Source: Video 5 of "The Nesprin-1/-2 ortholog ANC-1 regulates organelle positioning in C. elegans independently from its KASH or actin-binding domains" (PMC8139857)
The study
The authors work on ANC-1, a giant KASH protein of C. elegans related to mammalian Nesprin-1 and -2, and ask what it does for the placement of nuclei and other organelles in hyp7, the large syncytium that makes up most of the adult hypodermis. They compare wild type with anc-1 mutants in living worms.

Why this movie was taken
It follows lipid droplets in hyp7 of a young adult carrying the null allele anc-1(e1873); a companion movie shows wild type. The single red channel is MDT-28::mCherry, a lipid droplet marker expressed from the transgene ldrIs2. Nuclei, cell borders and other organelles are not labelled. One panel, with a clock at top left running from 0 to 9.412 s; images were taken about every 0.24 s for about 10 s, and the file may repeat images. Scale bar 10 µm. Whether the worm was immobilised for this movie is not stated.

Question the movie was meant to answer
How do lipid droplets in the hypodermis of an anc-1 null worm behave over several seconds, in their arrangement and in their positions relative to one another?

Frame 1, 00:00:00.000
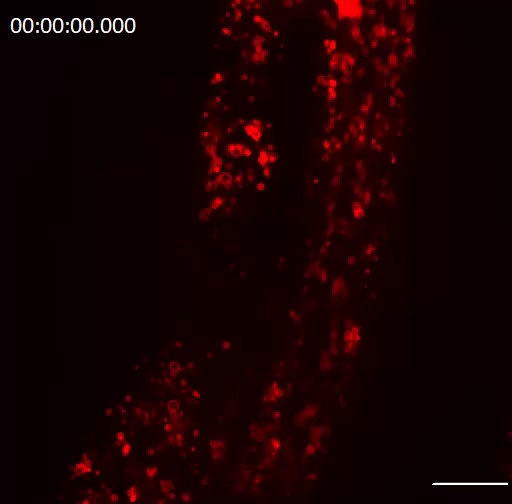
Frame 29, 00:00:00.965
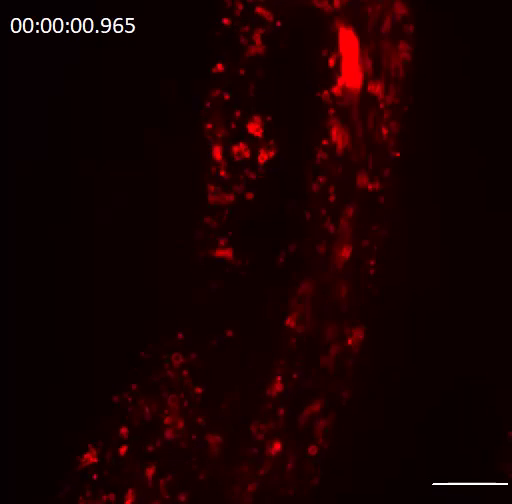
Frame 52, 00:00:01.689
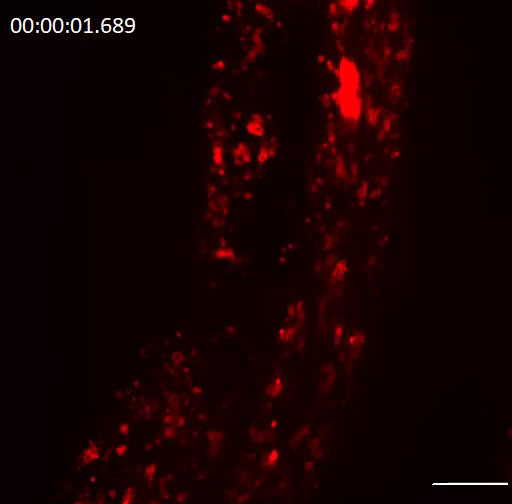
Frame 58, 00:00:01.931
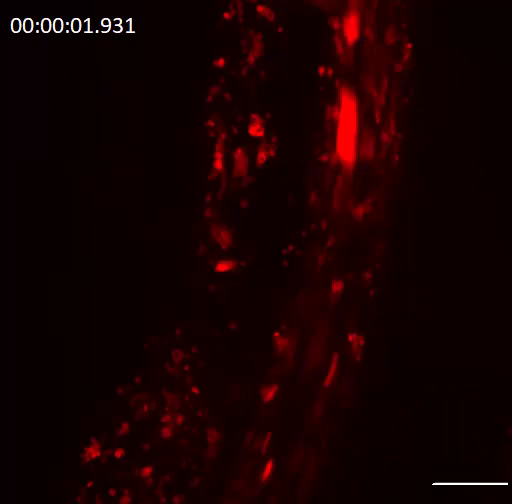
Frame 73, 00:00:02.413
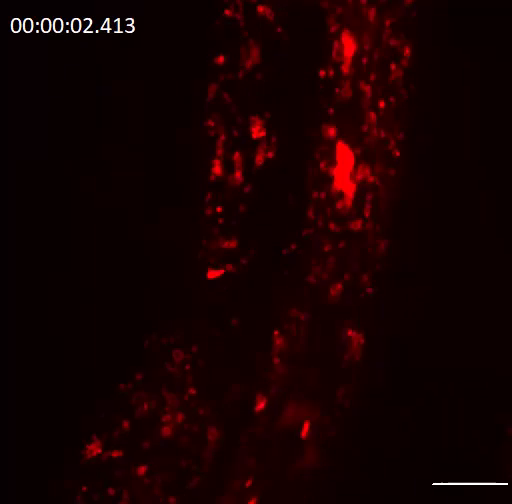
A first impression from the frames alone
Streaked and sharp droplets coexist within one exposure, so shear is local and has narrow boundaries. Frames: at 0.724 s nearly all droplets in the upper and middle larger band become long axial streaks. The clump at the body edge farther along and several small spots stay sharp in the same image. Focus drift, stage motion and frame registration cannot smear one droplet and spare its neighbour in one exposure. Inference: hyp7 cytoplasm without ANC-1 may yield along narrow slip zones instead of deforming smoothly, leaving islands attached by something other than ANC-1. Overlapping tissue layers at different depths remain the main alternative.

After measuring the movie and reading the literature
Mutant skin cytoplasm flows past stationary fat droplets
In one worm lacking the giant protein ANC-1, bursts of flow carry fat droplets along the middle of a skin-cell band at up to about 20 micrometres per second while many droplets at its margins stay almost still, and in the last burst the boundary between the two is about a micrometre wide or less; what holds the still droplets was not tested.

hyp7 is one large skin syncytium whose contents come loose without ANC-1. The first reader saw streaked and sharp lipid droplets in one exposure and inferred narrow slip zones, with islands held by another anchor. Two tests that idea needs could not be run: there is no depth or membrane imaging, and no candidate anchor is labelled.

The observation holds. The streaked image is a single acquisition at 0.724 s. About 6 of 72 upper and middle band droplets could be matched in place, against about 30 of 33 farther along; one interval earlier, about 99 of 101 matched. Streaks are motion blur: a droplet's streak length matches its travel per interval as it slows from about 20 um/s. A margin-core split of stillness in the streaked image itself was not clear, so the spatial pattern comes from later intervals.

Those intervals show a fast core between near-still margins. With the large bright aggregate masked, this holds in 14 of 14 slices at 7.7-9.4 s and in 6 of 8 at 1.0-2.9 s. In the last pulse the boundaries are narrow, 1-10 px, at most 1.3 um, in all 14 slices; an artificial step reads 3.3 px and an artificial parabola 36 px. In the first two pulses they are mixed: 5 of 11 narrow, 6 of 11 broad. I first thought the sharp edges were just the aggregate's outline; masking shows they are not. Narrow boundaries are therefore supported for the last pulse in this plane, but not as a general rule and not measured in the streaked image.

The second half of the reader's idea is untested. Most early 'islands' no longer matched in place at the next burst (about 3 of 31), so they were probably ahead of the flow. The edge clump and some margin droplets do persist, but walls, thin regions, another layer or a second anchor could each explain that. The aggregate's defocus suggests depth matters.

Slip between neighbours exceeds the threshold in 14 of 20 intervals here, 12 of 16 in the anc-1 ER movie, only 3 of 16 in the anc-1 mitochondria movie, and 0 of 51 in three wild-type movies. The spatial pattern itself was measured in one worm.

The paper reports loss of connection, plots droplet distances (Fig 8C-D) and proposes pressure-driven flow as the worm bends. I found no velocity profile there or elsewhere.

Verdict: a real flow pattern that adds spatial detail to a reported phenotype. Plug-like flow is the best description of the last pulse; its cause is open. Fast volumetric imaging with a hyp7 membrane marker would decide.

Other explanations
1) Narrow slip zones with islands held by a second, ANC-1-independent anchor (about 15%). The narrow-boundary half is supported: 14 of 14 late slices (<=1.3 um) and 5 of 11 early ones, away from the aggregate. My first explanation, that sharp edges were only the aggregate's outline, came out wrong. Against narrow zones as the rule: 6 of 11 early slices are 18-66 px wide. The anchor half is untested: no partner is labelled, and most early still spots failed to match in place at 1.93 s (about 3 of 31 matched), though the clump and some margin spots persist.
2) Moving and still droplets in different depths or tissue layers (about 25%). For: one optical plane, no membrane marker; sharp in-plane boundaries are what stacked or separate compartments could give; the aggregate's saturated area falls from 550 to 182 px and rises again, suggesting a depth change, while the clump stays sharp. Against: early intervals contain intermediate speeds within the band. Not excluded.
3) Focus drift, stage motion or bad registration (<2%): sharp and streaked objects share one acquisition and streak length matches displacement. Compression limits edge precision.

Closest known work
PMC8139857 (opened; the source, nearest): same movie; droplet slip and rapid flow reported; left as new here is only the spatial pattern in one worm: fast core, near-still margins, narrow late boundaries. PMC8139855 (opened in passages; Insight): same unanchored-organelle model, no profile in them. PMC4966953 (opened by keyword, no match; search abstract read): hydrodynamic inference of streaming in worm embryos, not hyp7. Search abstracts only: PMC9721489 (ANC-1 in axon growth), PMC4690613 (flat streaming profile in Nitella, motor-driven). No paper among the results of 7 searches measures flow across hyp7.

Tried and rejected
Frame repeats and registration as cause. Structure-tensor streak index: boxes mix objects, support only. Fixed-axis margin-core split of stillness in u3: no clear contrast. Parabolic fit as the general law: rejected for the last pulse; in unmasked fits 8 of 14 regions already had widths <=14 px and 6 of 14 had 27-49 px. Sharp edges as only the aggregate outline: rejected by masking. Fit limits: the width has a floor of about 1 px, an imposed step reads 3.3 px, correlation windows are 11 px wide, many slices outside y 90-170 gave unstable or bound-limited fits, and speeds within one slice can be mixed (IQR up to 13 px). Positive controls on synthetic step, parabola and uniform shift passed. Negative control: wild-type droplets, 92-100% within 3 px of common motion.

